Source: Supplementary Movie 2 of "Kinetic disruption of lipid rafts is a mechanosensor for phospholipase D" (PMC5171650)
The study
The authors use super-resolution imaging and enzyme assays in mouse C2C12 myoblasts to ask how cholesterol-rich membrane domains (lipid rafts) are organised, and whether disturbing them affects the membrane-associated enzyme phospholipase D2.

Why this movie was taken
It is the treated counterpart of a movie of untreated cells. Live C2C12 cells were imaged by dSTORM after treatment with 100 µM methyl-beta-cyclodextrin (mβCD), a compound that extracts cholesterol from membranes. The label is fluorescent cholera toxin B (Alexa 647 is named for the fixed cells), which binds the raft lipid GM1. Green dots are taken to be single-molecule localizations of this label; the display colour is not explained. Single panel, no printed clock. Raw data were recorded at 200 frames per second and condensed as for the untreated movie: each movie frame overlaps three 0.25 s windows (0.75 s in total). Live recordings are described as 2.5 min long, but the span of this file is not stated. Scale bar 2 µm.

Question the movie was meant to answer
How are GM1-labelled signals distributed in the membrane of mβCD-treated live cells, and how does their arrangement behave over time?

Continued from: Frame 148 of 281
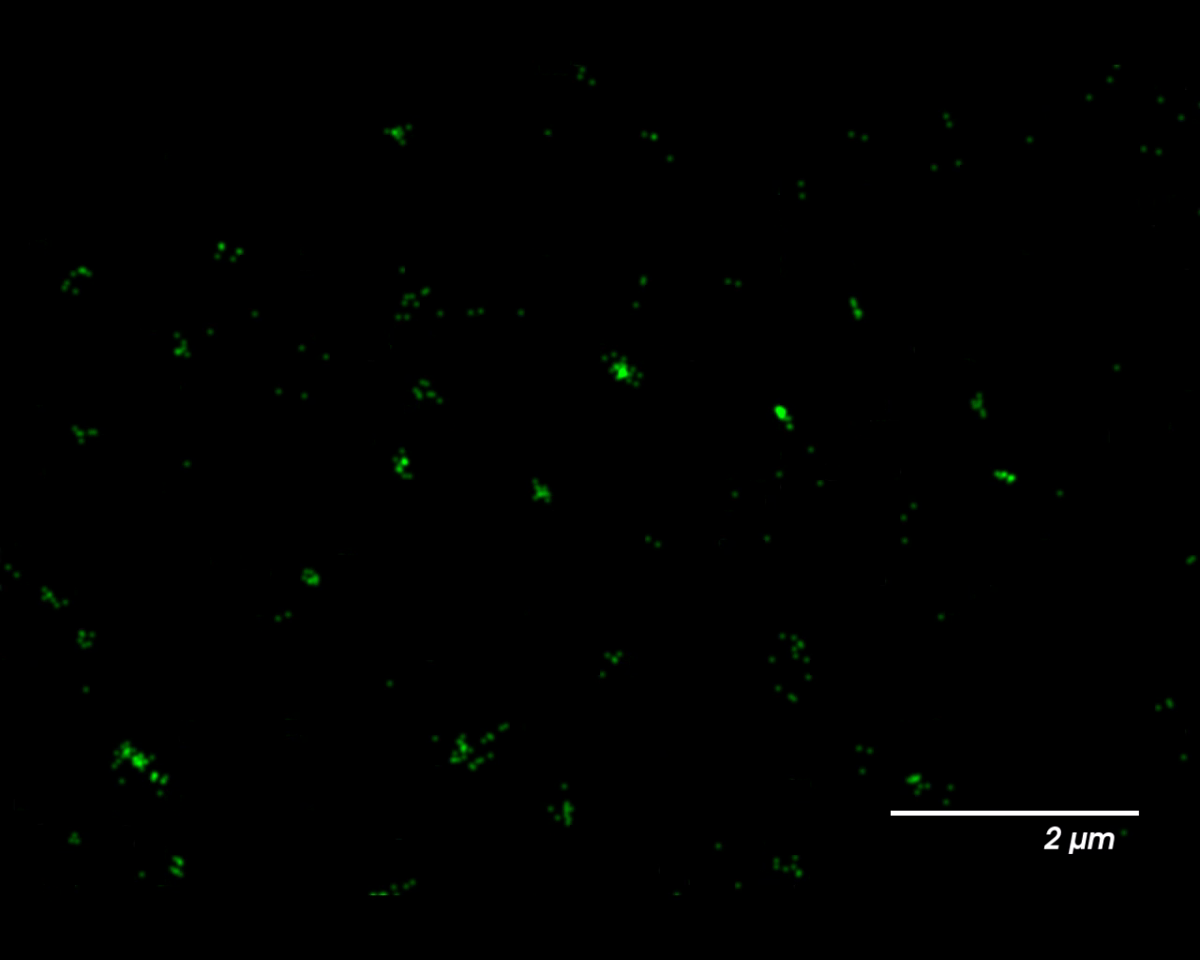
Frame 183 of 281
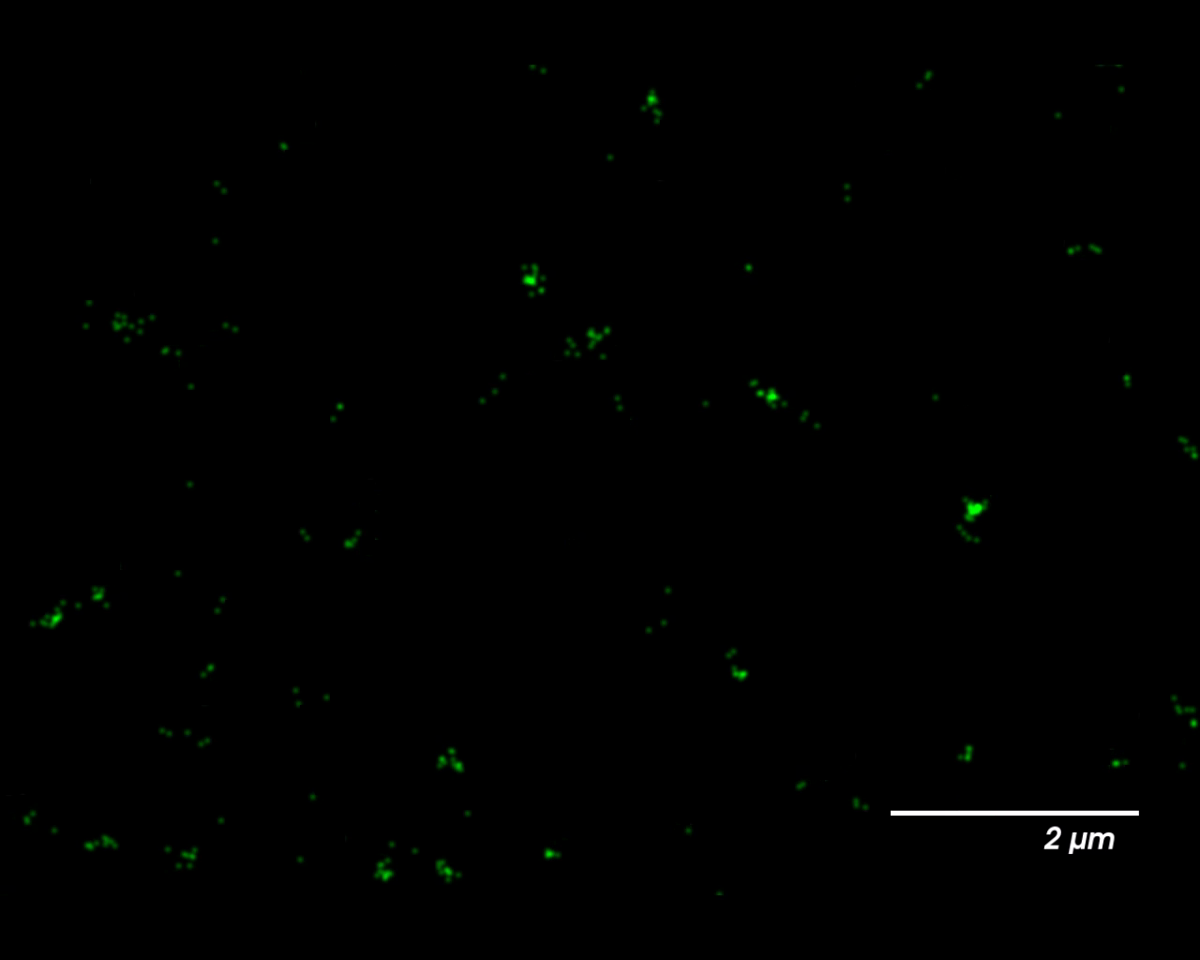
GM1–toxin complexes turn over almost everywhere during this interval, yet several small membrane regions keep regaining label. The long-held left-hand site, almost empty at the start, refills at once, alternates between a tight spot and one with a tail, then thins and empties; only loose label returns near it. The upper-right site also regains dense label for a few images before losing it. Right of centre, a dense site empties, fills, empties again and is dense once more by the end, each time within about 0.2 µm. The central cluster vanishes, then re-forms within a few hundred nanometres. These returns fit traps that outlast a visit, but toxins blinking in place or chance arrivals remain possible.

The clearest probable transfer is at upper centre: a compact group sends out a trail about 0.5 µm long, spots then occupy both ends, and finally only the far end remains dense. This order fits hopping better than unrelated blinking.

Near the right edge, loose label gains a core, reopens and contracts into one of the densest spots, whereas the large lower-left cluster is lost early. At the bottom, a group stays put, then gains a neighbour about 0.5 µm away. Confinement after mβCD is thus being renewed, without clear net dispersal.

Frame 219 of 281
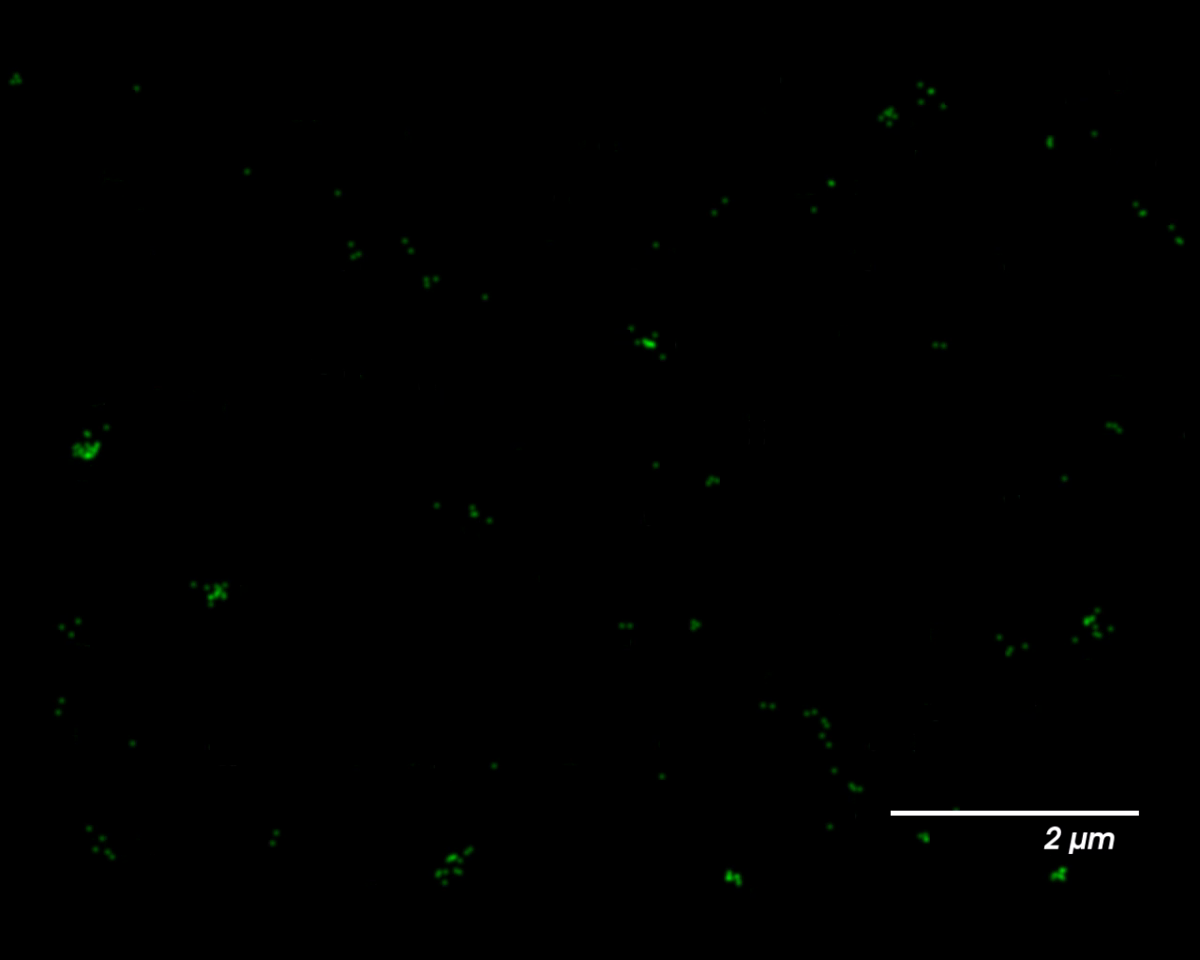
GM1–toxin complexes lose several of the densest confinement sites and gain others, so trapping in the mβCD-treated membrane keeps forming at changing places. The site right of centre holds its label at first, then empties; later a weaker group appears about 0.3 µm away and is also gone by the end. That weakens my earlier case for a lasting trap there. The lower left-centre site instead regains label, holds a dense cluster that creeps about 0.2 µm and tightens over several images, then empties again. Two lower-right groups condense sharply and are then lost, while three bright spots stand together left of the upper centre. One of these stays within about 0.1 µm before thinning to a few localizations; the others fade or vanish sooner, through escape or blinking.

Capture is clearest late on the left, where loose label contracts into a dense cluster and a sparse group below it fills in place. At right, another loose group gains a core, while a compact group to its lower left opens into a curved chain about 1 µm long, probably mobile label. Upper-centre label keeps reappearing within roughly half a micrometre, too widely to require one fixed trap. The final image has the fewest localizations so far, roughly 190.

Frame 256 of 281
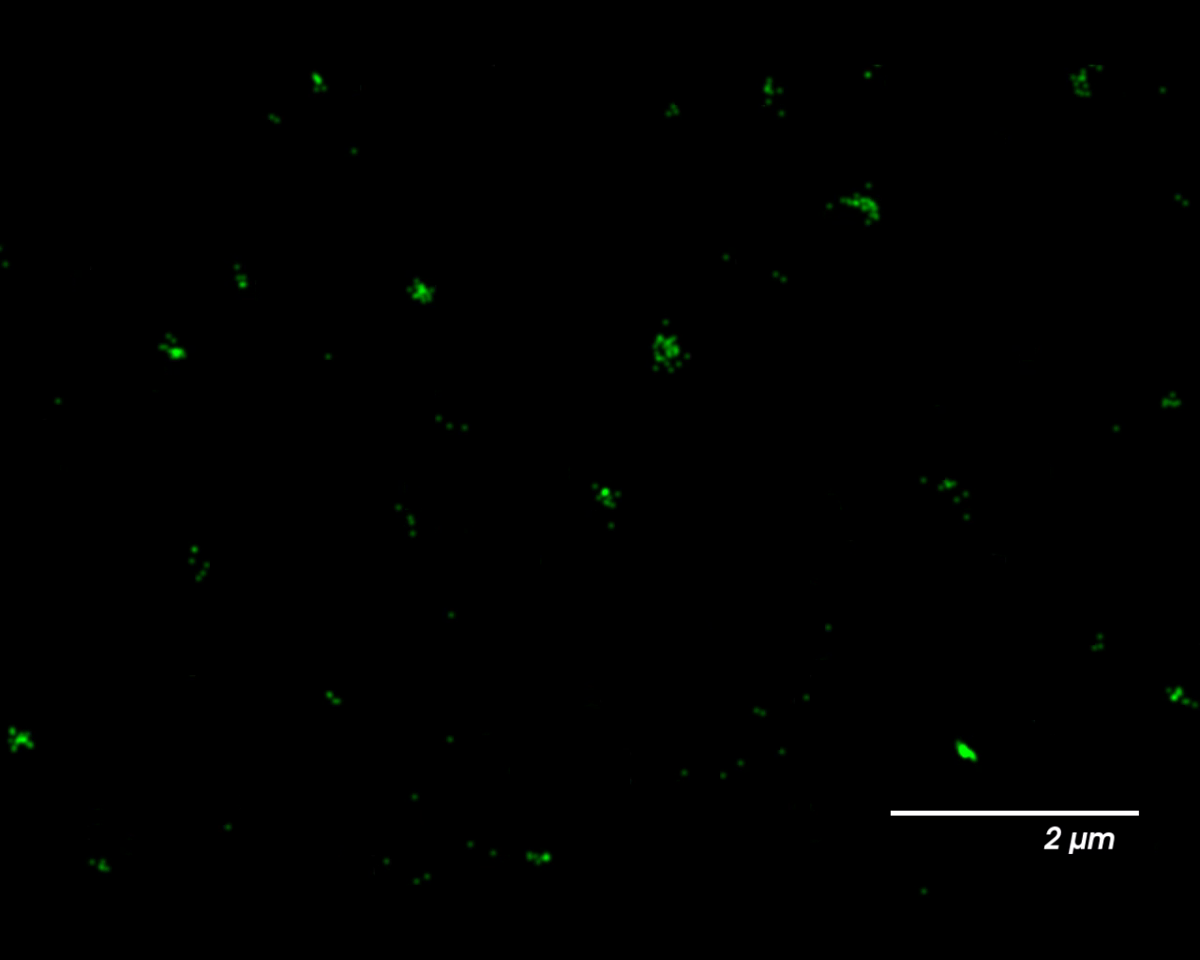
GM1–toxin complexes keep leaving and forming confinement sites, and even the tightest stops are mostly brief in this mβCD-treated membrane. Both left-hand groups captured at the end of the last interval are soon lost, and one at the bottom brightens, then disappears. Further right on that side, a loose group with a trail about 1 µm long gathers into a dense elongated cluster along its former path, then thins to a few localizations in place. The gathering fits a mobile complex being trapped; the thinning could be blinking, bleaching or fast escape.

Below the centre, label spreads along a curved chain about 3 µm long, probably several complexes. Compact spots then appear near its path; one persists before giving way to sparse localizations. A separate lower-right spot appears late and tightens in place. Central label fades and finally returns as a broad cluster within about 0.2 µm of its old site. In the last image a compact spot also reappears within about 0.1 µm of the long-held left-hand site, which had carried almost no label since before the last interval. Recapture, a new arrival or reblinking could explain either return. Clustering is still being renewed, without net dispersal.

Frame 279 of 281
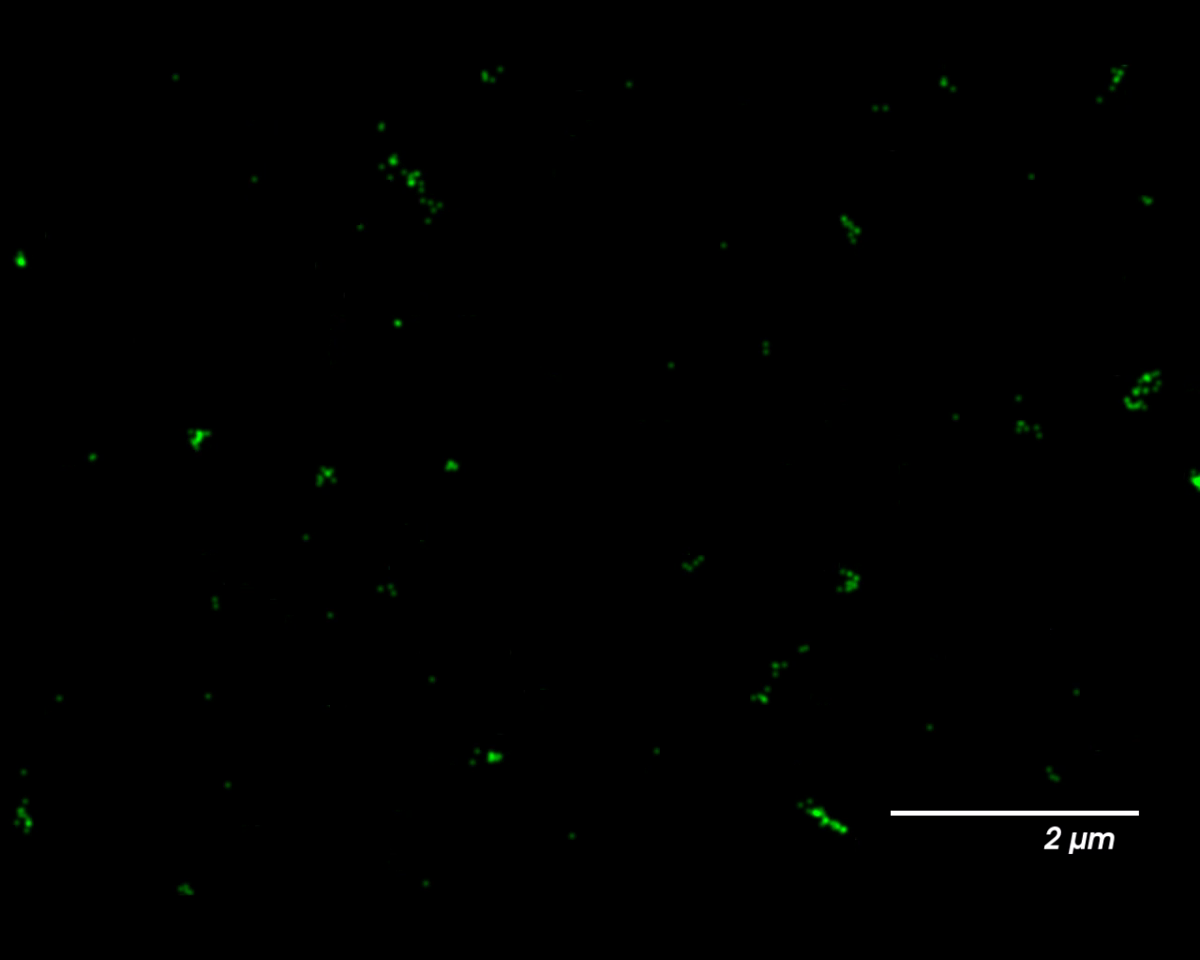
GM1–toxin complexes still turn over by capture and release near the end of the movie, so confinement keeps renewing itself after mβCD. At lower left-centre, a loose patch condenses into a dense elongated group, loosens around a core, then scatters. Just below, a trail about 1 µm long gathers near its upper end and becomes a compact spot, as expected if a mobile complex is trapped.

On the left, the refilled long-held site empties, a small spot appears about 0.35 µm below it, and label then grows about 0.7 µm below into a spot that holds within 0.1 µm. These steps follow nearly the same path as the earlier escape from this site, so transfer is likely, though each step is only a few localizations. A left-edge site thins and later brightens in place, through recapture or blinking. The tight lower-right spot and both central groups are lost early.

Compact and loose groups still coexist, without clear net dispersal. GM1 clustering therefore survives this treatment in a labile form, but this movie alone cannot show what cholesterol loss changed.

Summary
In the outer leaflet of the myoblast membrane, GM1 bound by cholera toxin B alternates between confinement and wandering. Confined label forms compact spots about 150–300 nm across, and probable mobile label forms patches or strings up to about 1 µm. In frame 1, clusters already stand in nearly unlabelled membrane despite mβCD. Through frames 17–65, complexes are captured and released at many sites, while three places (left, lower left-centre, upper right) carry label in over 90% of images up to frame 93. Field-wide clustering changes little over frames 17–51 and tightens by frame 57. The long-held sites first let go around frames 83–93, then refill: the left one is occupied again until about frame 170 and briefly at frame 256. Label steps up about 40% at frame 17, then falls roughly fourfold from its peak by the end, with no even spread replacing the clusters. The 281 frames hold only 99 distinct images, each shown for two or three frames (40–42 are one image). If they are back-to-back 0.75 s windows, the file spans about 75 s.

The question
Largely answered for distribution. GM1 label in mβCD-treated cells is uneven, as compact clusters, looser patches, strings and isolated localizations, in every image. The arrangement is labile: clusters contract, stretch, vanish and re-form, best seen across frames 51–57 (tightening) and 65–111 (escape and return). Against the untreated movie, clusters are of similar size, but label leaves its place sooner. In the first third, label ten images apart coincides about half as well (30% against 64% of the clustering within an image), and 3 regions stay labelled in at least 80% of images, against 16 (13 after allowing for the treated cell's sparser label). This fits weaker retention after mβCD, but it is one movie per condition, cholesterol was not measured here, and the 100 µM dose is probably mild. Blinking and the pentavalent toxin also limit what a "cluster" means.

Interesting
First, label stays put for less time after mβCD although clusters look alike, so cholesterol may stabilise the traps more than it sets their size. Earlier bleaching-recovery work found that mβCD slows this toxin's diffusion [PMC3325267], so looser trapping and slower long-range movement would need to be reconciled. Moderate confidence in the difference, low in its cause; repeat over many cells and doses, with cholesterol add-back.

Second, the left-hand site is labelled in nearly 90% of images up to about frame 180, where chance rearrangement gives at most about 14%. Its label leaves about 0.5 µm downward by frame 83, returns by frame 96, and probably takes a similar path after frame 256. This suggests a lasting trap, such as a pit or actin-linked patch, with a preferred neighbour; toxin stuck to glass would not move out and back. Moderate confidence for the site, low for the route; image clathrin, caveolin or actin with GM1, and track sparse monovalent toxin.

Third, the untreated cell shows the same early step up and a similar decline, so photoswitching and bleaching explain the label loss better than mβCD-driven internalization or toxin loss. Fairly high confidence; compare fixed cells under the same illumination.

